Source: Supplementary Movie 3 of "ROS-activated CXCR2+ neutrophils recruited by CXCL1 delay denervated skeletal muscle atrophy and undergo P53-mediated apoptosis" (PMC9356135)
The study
The authors cut the sciatic nerve on one side in mice, so that the gastrocnemius (calf) muscle loses its nerve supply without being injured directly, and ask whether neutrophils have any part in what follows in the muscle.

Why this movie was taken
It is one of a series of live recordings of the muscle at successive times after denervation; this one is labelled Den(3-6h). The exposed gastrocnemius of an anaesthetised mouse is imaged by spinning-disk confocal intravital microscopy, in a single panel. Red is anti-PECAM-1, given intravenously, marking blood vessel walls. Blue is anti-Ly6G, a neutrophil marker, described as applied topically. The genotype is not stated for this movie; wild-type C57BL/6 is likely. The meaning of the fixed yellow arrow is not given for the movie; in the matching figure, a large yellow arrow marks blood vessels and small ones mark muscle fibres. Scale bar 10 µm. The frame interval is not stated and there is no running clock.

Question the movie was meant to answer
Are neutrophils present in the vessels of denervated muscle in this time window, and if so, how do they behave?

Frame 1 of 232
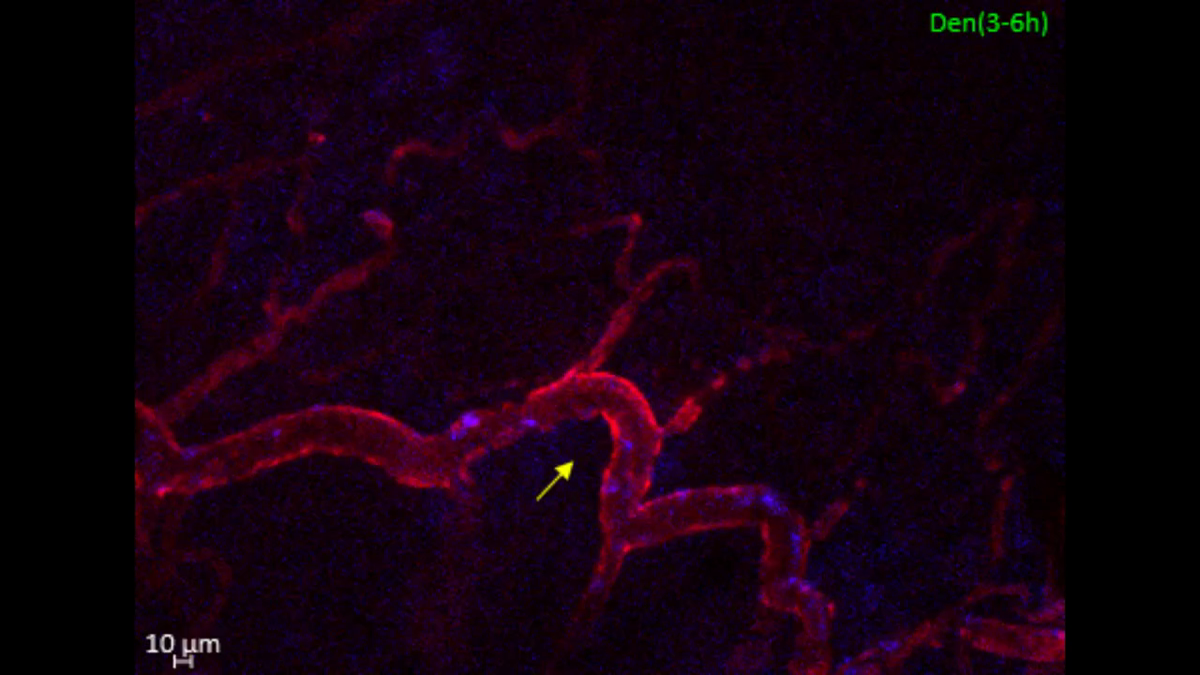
The microvasculature of a calf muscle is carrying blood a few hours after its nerve was cut, and neutrophils already appear to be inside it. Anti-PECAM-1 outlines the endothelium, most strongly at cell borders and vessel edges: a winding vessel roughly 25 µm wide takes in or gives off narrower branches, with capillary-sized vessels beyond. The dark areas between are mostly unlabelled muscle fibres. The width and irregular course suggest a postcapillary or collecting venule, but flow direction would be needed to exclude an arteriole.

In other tissues, neutrophils mostly pass through in the blood; when venular endothelium is activated, selectins slow them into rolling, and integrins binding ICAM-1 arrest them, after which they may crawl and cross the wall. Here the muscle itself was not injured, so the test is whether loss of innervation alone, through signals from nerve, fibres or endothelium, engages that sequence.

At this moment several compact Ly6G-positive spots lie within the main vessel, many along its wall, including a bright one near a branch point and others at the downstream-or-upstream bends. None is clearly outside a vessel; the faint extravascular haze is probably background. A single frame cannot separate adherent cells from rolling or passing ones, so persistence of each spot is what to watch.

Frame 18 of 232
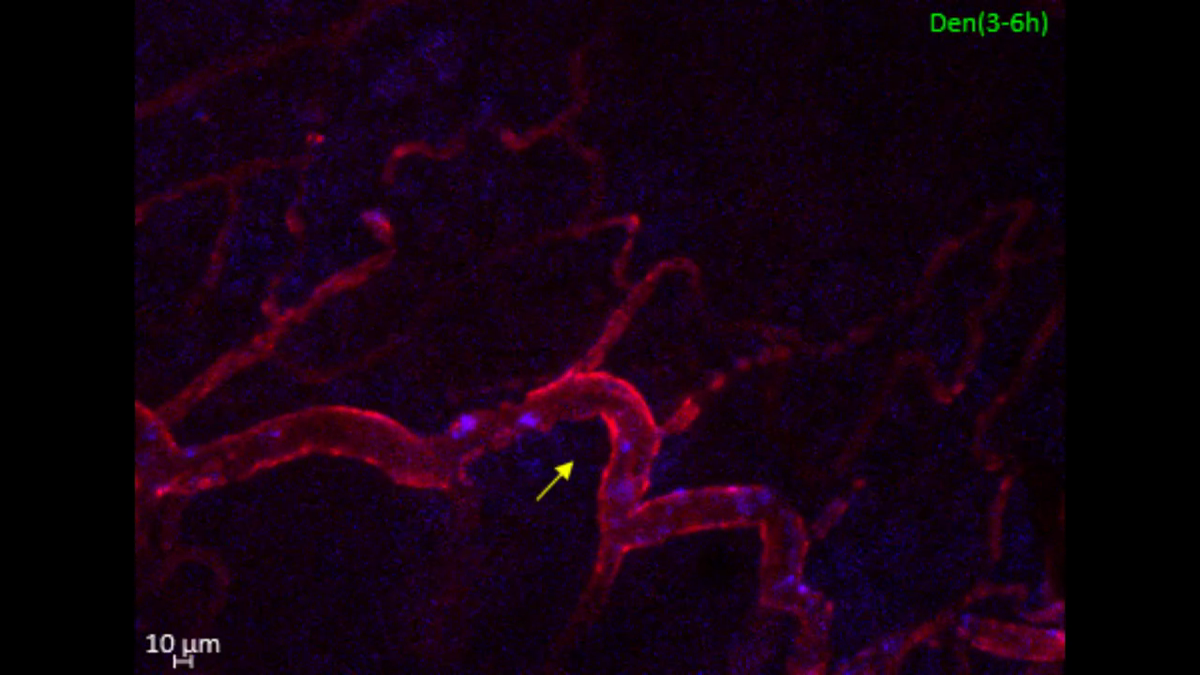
Neutrophils in this vessel now behave in three ways: some hold on the wall, one creeps, and one rolls past and is caught. The rolling Ly6G-positive cell reaches the fork from the narrower branch that joins there, then moves up the limb and round the sharp curve in steps of roughly 15 to 35 µm per frame. About halfway through the interval it comes up against the arrested neighbour on the approach to the curve, and that signal stays brighter afterwards, so the visitor was probably held beside it. This ordered path points to flow from the fork toward the branch point, and a branch feeding in at the fork fits a venule better than an arteriole.

The bright cell or small cluster near the branch point stays put, as do smaller spots within the limb and on the wall beyond the fork. Such holding suggests firm adhesion, probably through integrins binding endothelial ICAM-1, although neither molecule is labelled. At the bend beyond the fork, one cell separates from its group and creeps about 10 µm along the wall toward the fork, far more slowly than the roller, which fits crawling by an adherent cell. Just above the fork, the Ly6G signal spreads into a paler patch but does not leave.

The vessel keeps its calibre, and no neutrophil has clearly crossed the wall.

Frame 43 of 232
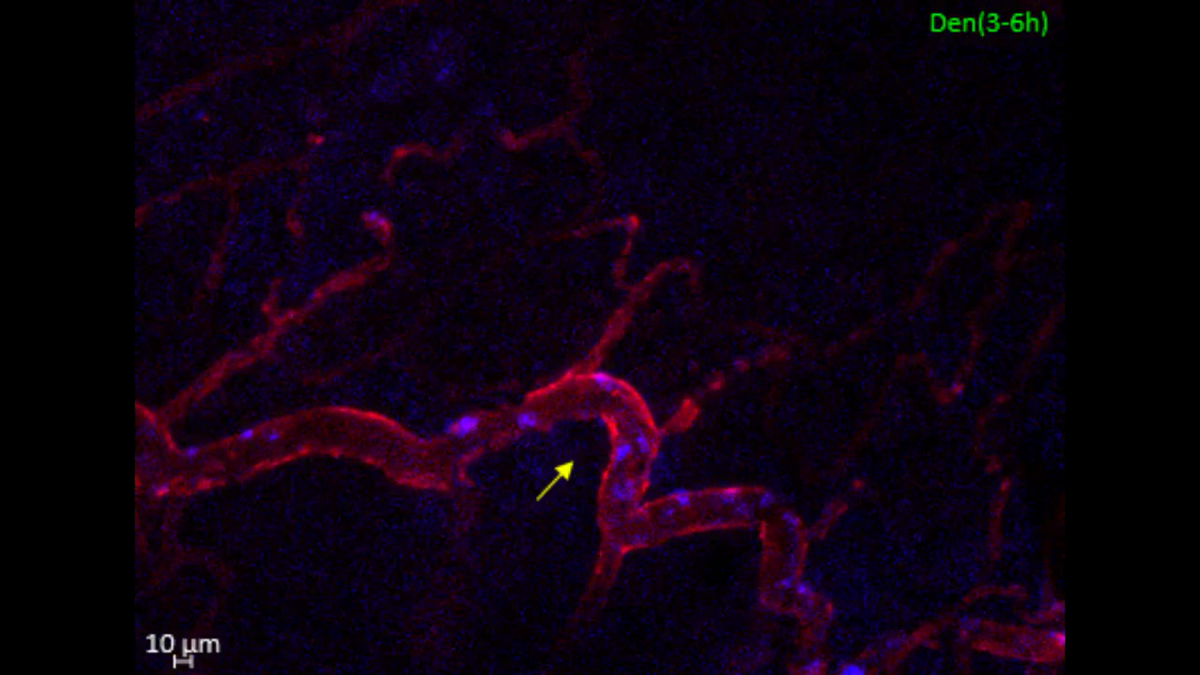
Neutrophils are accumulating on this vessel wall, because rolling cells are stopping while those already held stay. One Ly6G-positive cell passes the fork, slows in the limb, rolls up to the outer wall of the sharp curve and stops at its crest, the last 35 µm taking about two frame steps; it then keeps its place. Shortly before, a second cell settles beside the one already in the limb, and later another stops far along the wide segment. The bright cell or cluster near the branch point and its neighbour remain fixed, so capture is outpacing release. Rolling giving way to abrupt holding is the expected sequence when selectin tethering passes into integrin arrest, though neither was labelled.

Other cells are not retained: several pass along the wide segment in steps of about 10 to 40 µm, including a large Ly6G-positive body, probably a pair or small cluster, seen just beyond the branch point. The diffuse patch above the fork holds its position throughout, so it is probably one or two adherent cells, slightly spread or out of focus. The cell creeping away from the upstream bend continues slowly toward the fork.

Activated endothelium probably explains the retention, though slow local flow could contribute. The vessel keeps its calibre, and no neutrophil has clearly crossed its wall, so recruitment still looks intravascular.

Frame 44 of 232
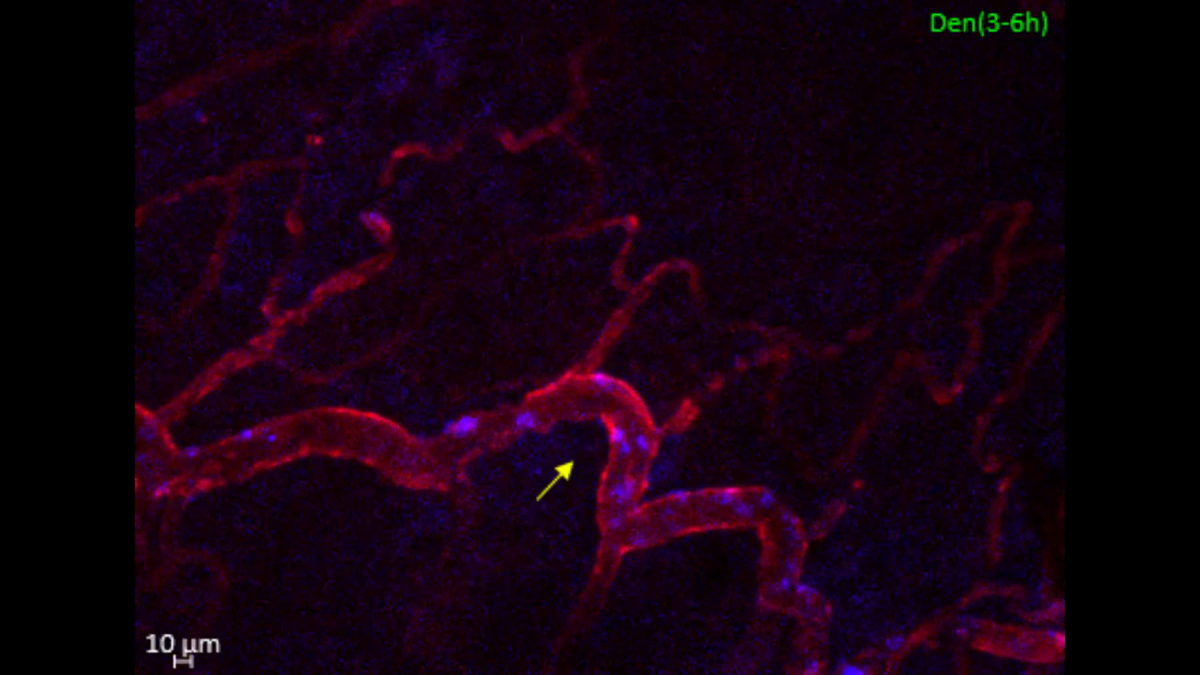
The neutrophils held on this vessel wall did not measurably change their behaviour over this single frame step. The bright cell or cluster near the branch point, its neighbour before the sharp curve, the cell on the crest and the pair on the wall beyond the fork all keep their places, consistent with firm adhesion rather than passage with the blood.

The exception is in the limb below the curve, where one Ly6G-positive spot now sits about 13 µm nearer the curve while the cells beside it stay put. It is probably a rolling cell, moving the same way as the cell that was caught at the crest, although one step alone cannot exclude one cell replacing another.

The previous frame was recorded with a darker background, so small differences in how faint capillaries and dim neutrophils look across this step should not be read as vessels opening or cells detaching. No neutrophil has clearly left the vessel.

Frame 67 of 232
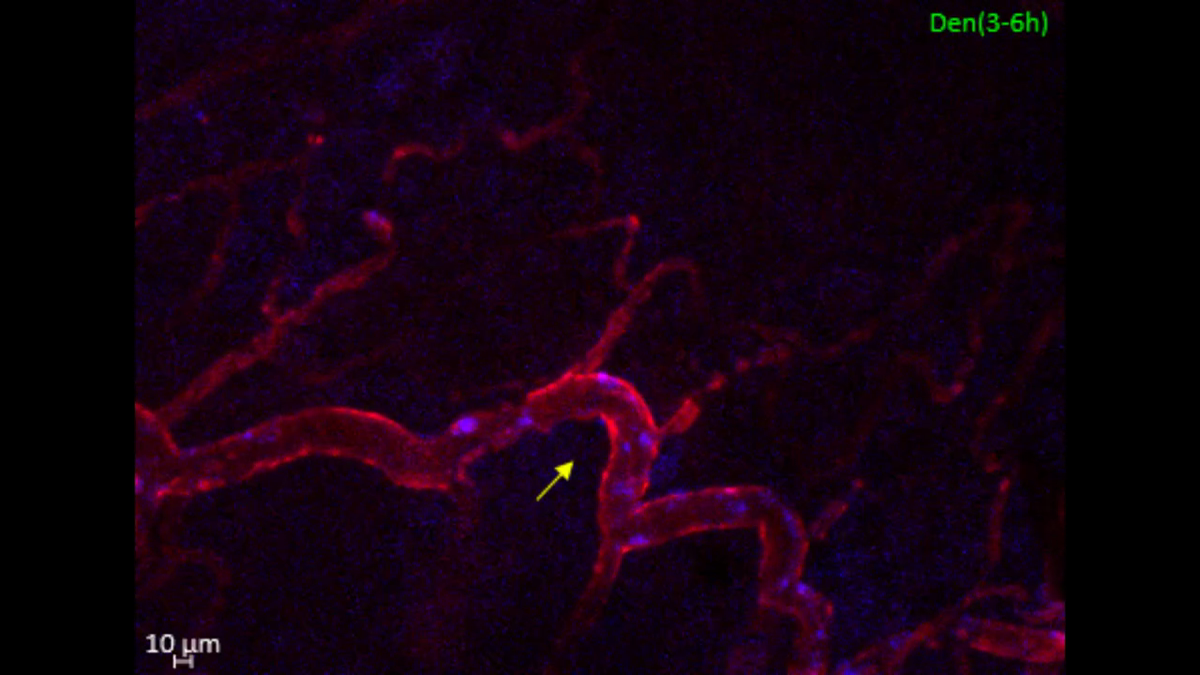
Neutrophils are rolling the length of this vessel past others that stay arrested. The cell seen moving up the limb can now be followed: it rounds the curve beneath the crest cell, passes the arrested neighbour and the branch-point cell, and continues down the wide segment to its far end, covering about 275 µm at roughly 20 to 35 µm per frame without stopping. At least two more Ly6G-positive cells then enter the wide segment just beyond the branch point, a few frames apart, and move off in the same direction. Steady, repeated steps along the wall fit selectin-type rolling that never matures into firm adhesion.

The shared direction, from fork round the curve into the wider segment, makes flow that way the best reading and supports a venule.

The bright cell or cluster near the branch point, its neighbour, the crest cell and the pair in the limb hold, as does the cell that stopped farther along the wide segment. The patch above the fork also stays, consistent with adherent cells there. Retention is therefore selective, and I see no net accumulation here or clear exit into muscle.

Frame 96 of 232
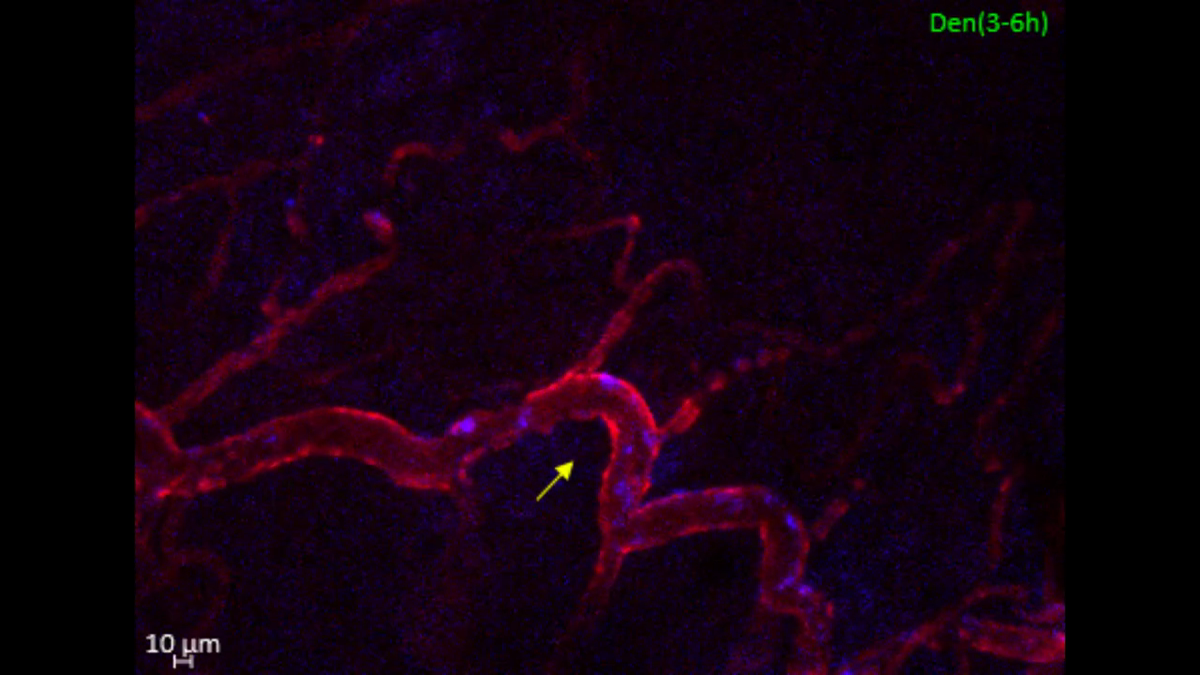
Neutrophil traffic on this vessel wall continues as turnover around a stable core, with no clear net build-up. The bright cell or cluster near the branch point, its neighbour and the crest cell all hold, and the limb below the curve keeps its pair, which fits integrin-type arrest. The patch above the fork stays as well and varies only in brightness, so it is better read as adherent cells than as a series of visitors.

Other sites exchange cells. A Ly6G-positive cell on the fork's lower wall holds for only about four frames, and the cell that had stopped farther along the wide segment fades away after some 45 frames, so arrest there was not permanent. A new cell arrives at the bend beyond the fork and stops, holding for the rest of the interval.

Another cell is not caught. It passes up the limb, round the curve and through the wide segment in consecutive frames, a large body just beyond the branch point being one sighting of it, at about 30 to 50 µm per step. That is somewhat faster than the earlier roller, so it was probably tethered more weakly. Vessel calibre is unchanged, and I see no neutrophil clearly outside it.

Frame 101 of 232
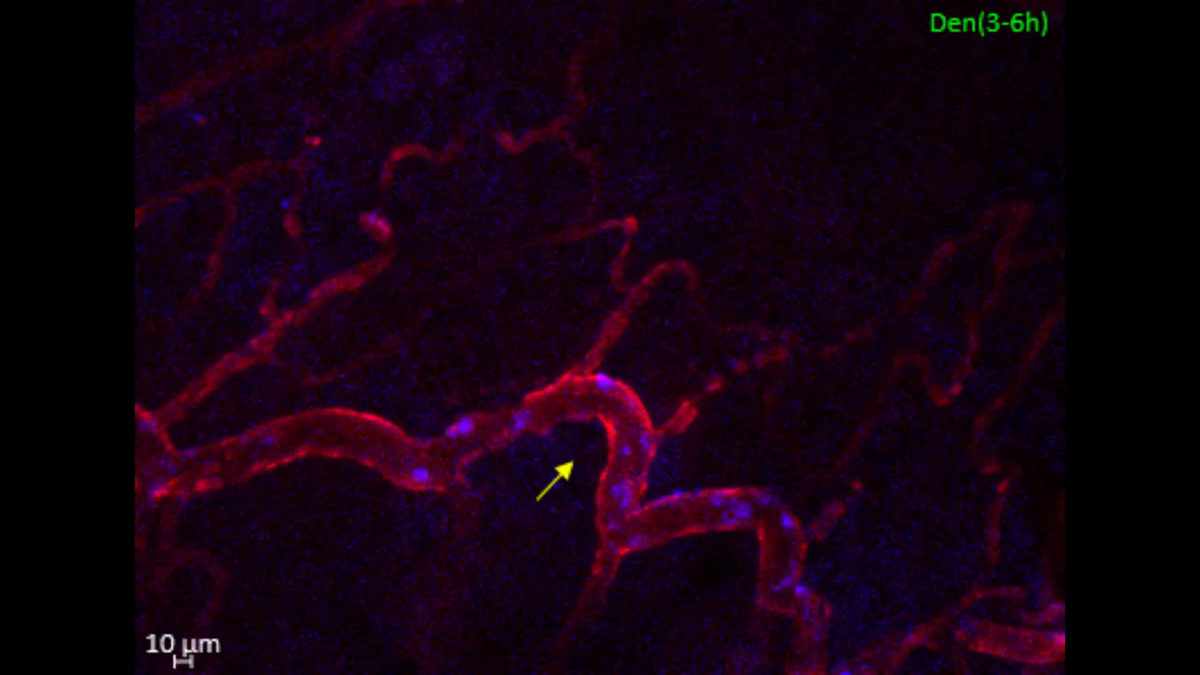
Neutrophils are still being delivered to this vessel and slowed at preferred places, while the arrested core holds. A bright Ly6G-positive cell now sits near the lower wall of the wide segment just beyond the branch point, appearing at full brightness within a single frame step. It therefore came in quickly, with the blood or by fast rolling, and only the following frames can show whether it has been captured.

Earlier cells appeared briefly in this same stretch, so it may be a recurrent contact site. In other venules, confluences and widenings lower wall shear, and red cells push leukocytes outward, favouring selectin tethering; that probably applies here, if this is a venule.

Between the fork and the next bend, Ly6G signal also strengthens into a distinct cell or pair, perhaps newly slowed neutrophils, although a small focus shift may contribute. The crest cell, the cluster near the branch point, its neighbour and the pair in the limb do not move, and no neutrophil has clearly left the vessel.

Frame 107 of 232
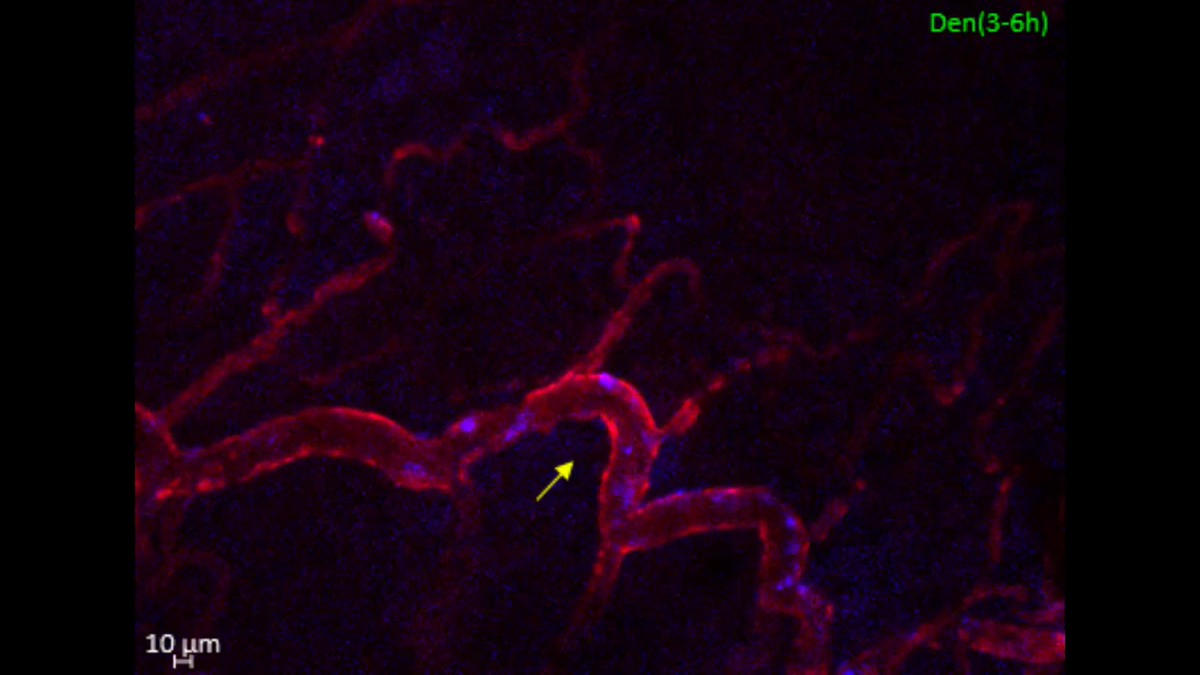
Neutrophils are rolling along this vessel in a consistent direction, past cells that remain arrested. The newcomer in the wide segment was not captured: it moves about 15 µm farther from the curve in one frame step, and after that only paler signal shows farther along. A paler Ly6G-positive cell later occupies the same stretch, supporting a recurrent contact site.

Upstream, the pair I described as newly slowed leaves its place and reaches the fork in one step of about 50 µm; one cell then moves about 20 µm, lingers for some three frames just above the fork with steps under 5 µm, and goes. A cell next appears on the curve's inner wall and then beside the arrested neighbour, where the two signals form an elongated patch. Individual identities are uncertain between sightings, but this order strengthens the case for flow from fork to wide segment, and so for a venule. The patch above the fork stays when the visitor leaves, so visitors slow there beside cells that are already adherent.

The crest cell holds; the branch-point cluster stays but becomes more compact as one member is lost. Selectin-type tethering probably slows many cells, with few progressing to arrest. None clearly exits.

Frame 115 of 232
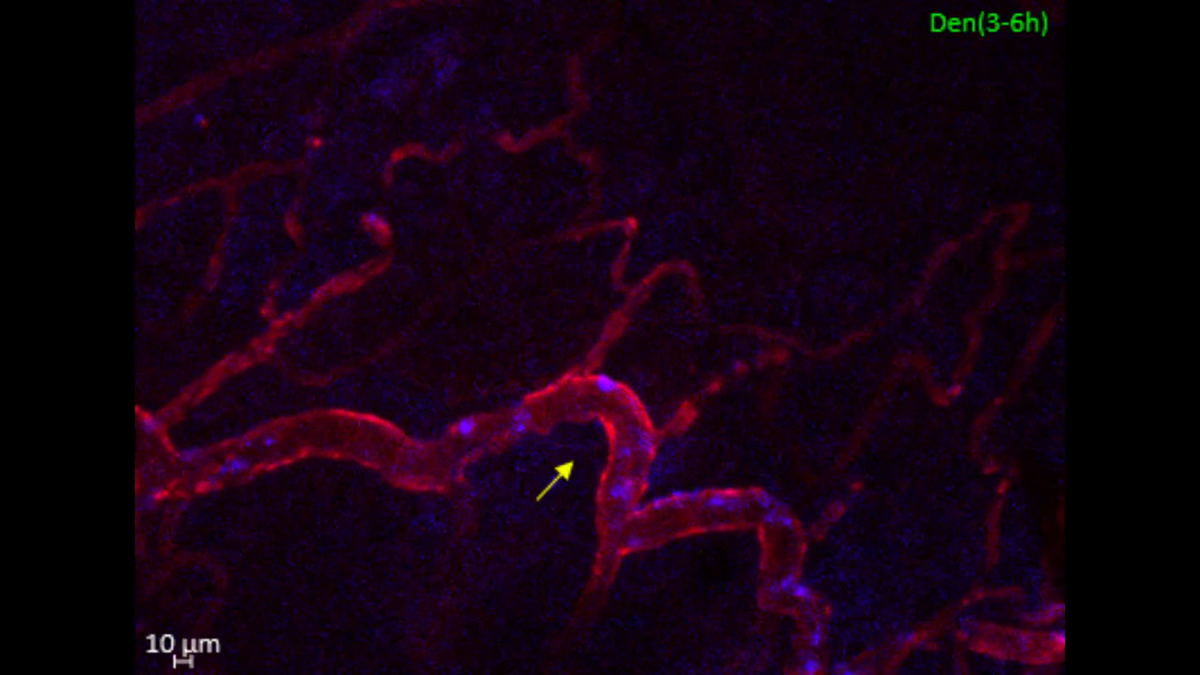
Neutrophils are still slowing on this vessel wall and being swept on, and one that had been held at the upstream bend lets go. A rolling Ly6G-positive cell reaches that held cell at the bend beyond the fork; the combined signal swells, shifts toward the fork over about three frames, and is then gone except for a small spot. The cell had kept its place there for some 20 frames, so its adhesion was real but reversible.

Farther on, a bright cell appears on the lower wall just beyond the branch point and is about 45 µm farther along the wide segment two frame steps later, consistent with weak tethering and with flow toward the wide segment; paler cells then lie farther still.

The elongated patch beside the arrested neighbour shrinks, so the visiting cell has probably left; the neighbour itself is also dimmer than before, so it may have flattened, shifted or lost a partner. Just above the fork, visitors briefly brighten the resident patch without displacing it. A bright cell appears in the limb beyond the upstream bend, suggesting continuing supply.

The crest cell and the one near the branch point hold. Lasting arrest remains the exception, and no neutrophil clearly enters the muscle.

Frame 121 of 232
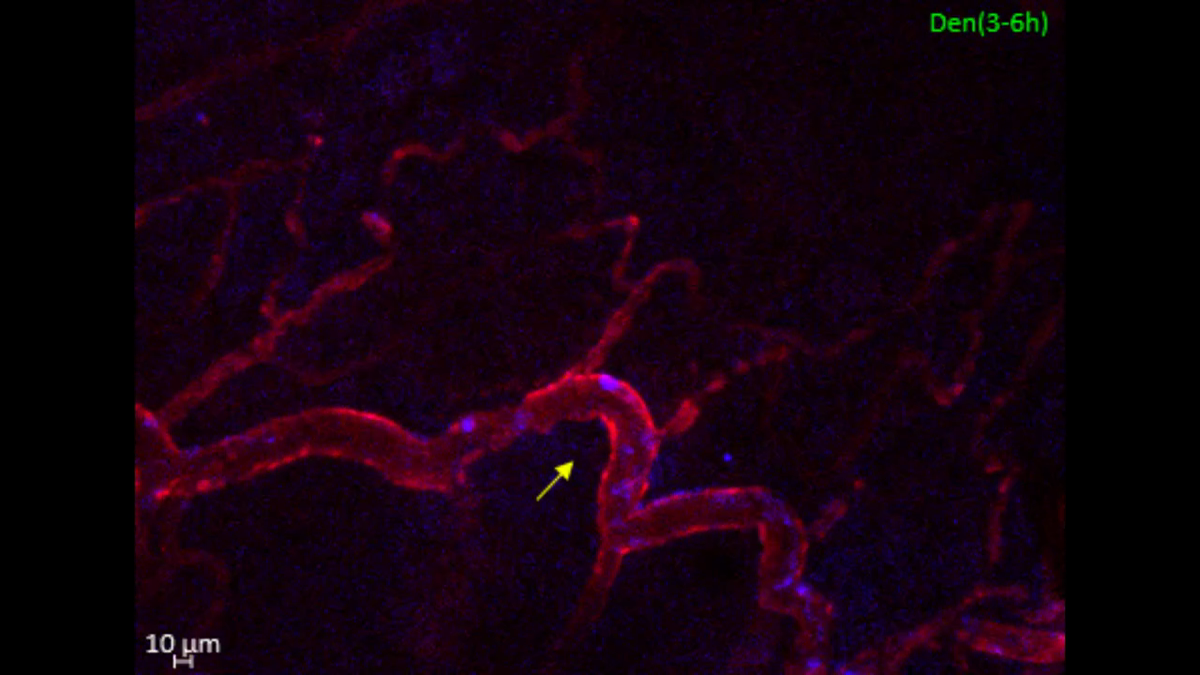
The arrested neutrophils keep their grip on the vessel wall while the loosely held ones thin out, so traffic eases without net accumulation. The crest cell, the cell near the branch point and the small pair in the limb below the curve all stay in place, consistent with sustained integrin-type adhesion. The paler cells far along the wide segment are largely gone. Just above the fork, the Ly6G patch spreads and weakens but does not clear, so the adherent cells there are probably changing shape or depth, or have lost a visitor. Dimming between the fork and the next bend may be partly focus.

A small, compact Ly6G-positive spot appears in the last frame between the curve and the neighbouring capillaries, outside any outlined vessel. I would not call it a neutrophil that has crossed the wall: no cell is seen leaving the vessel toward it, and it arrives in one step. It could be a cell in an out-of-focus capillary or a clump of the topical antibody; persistence or crawling would favour a tissue neutrophil.

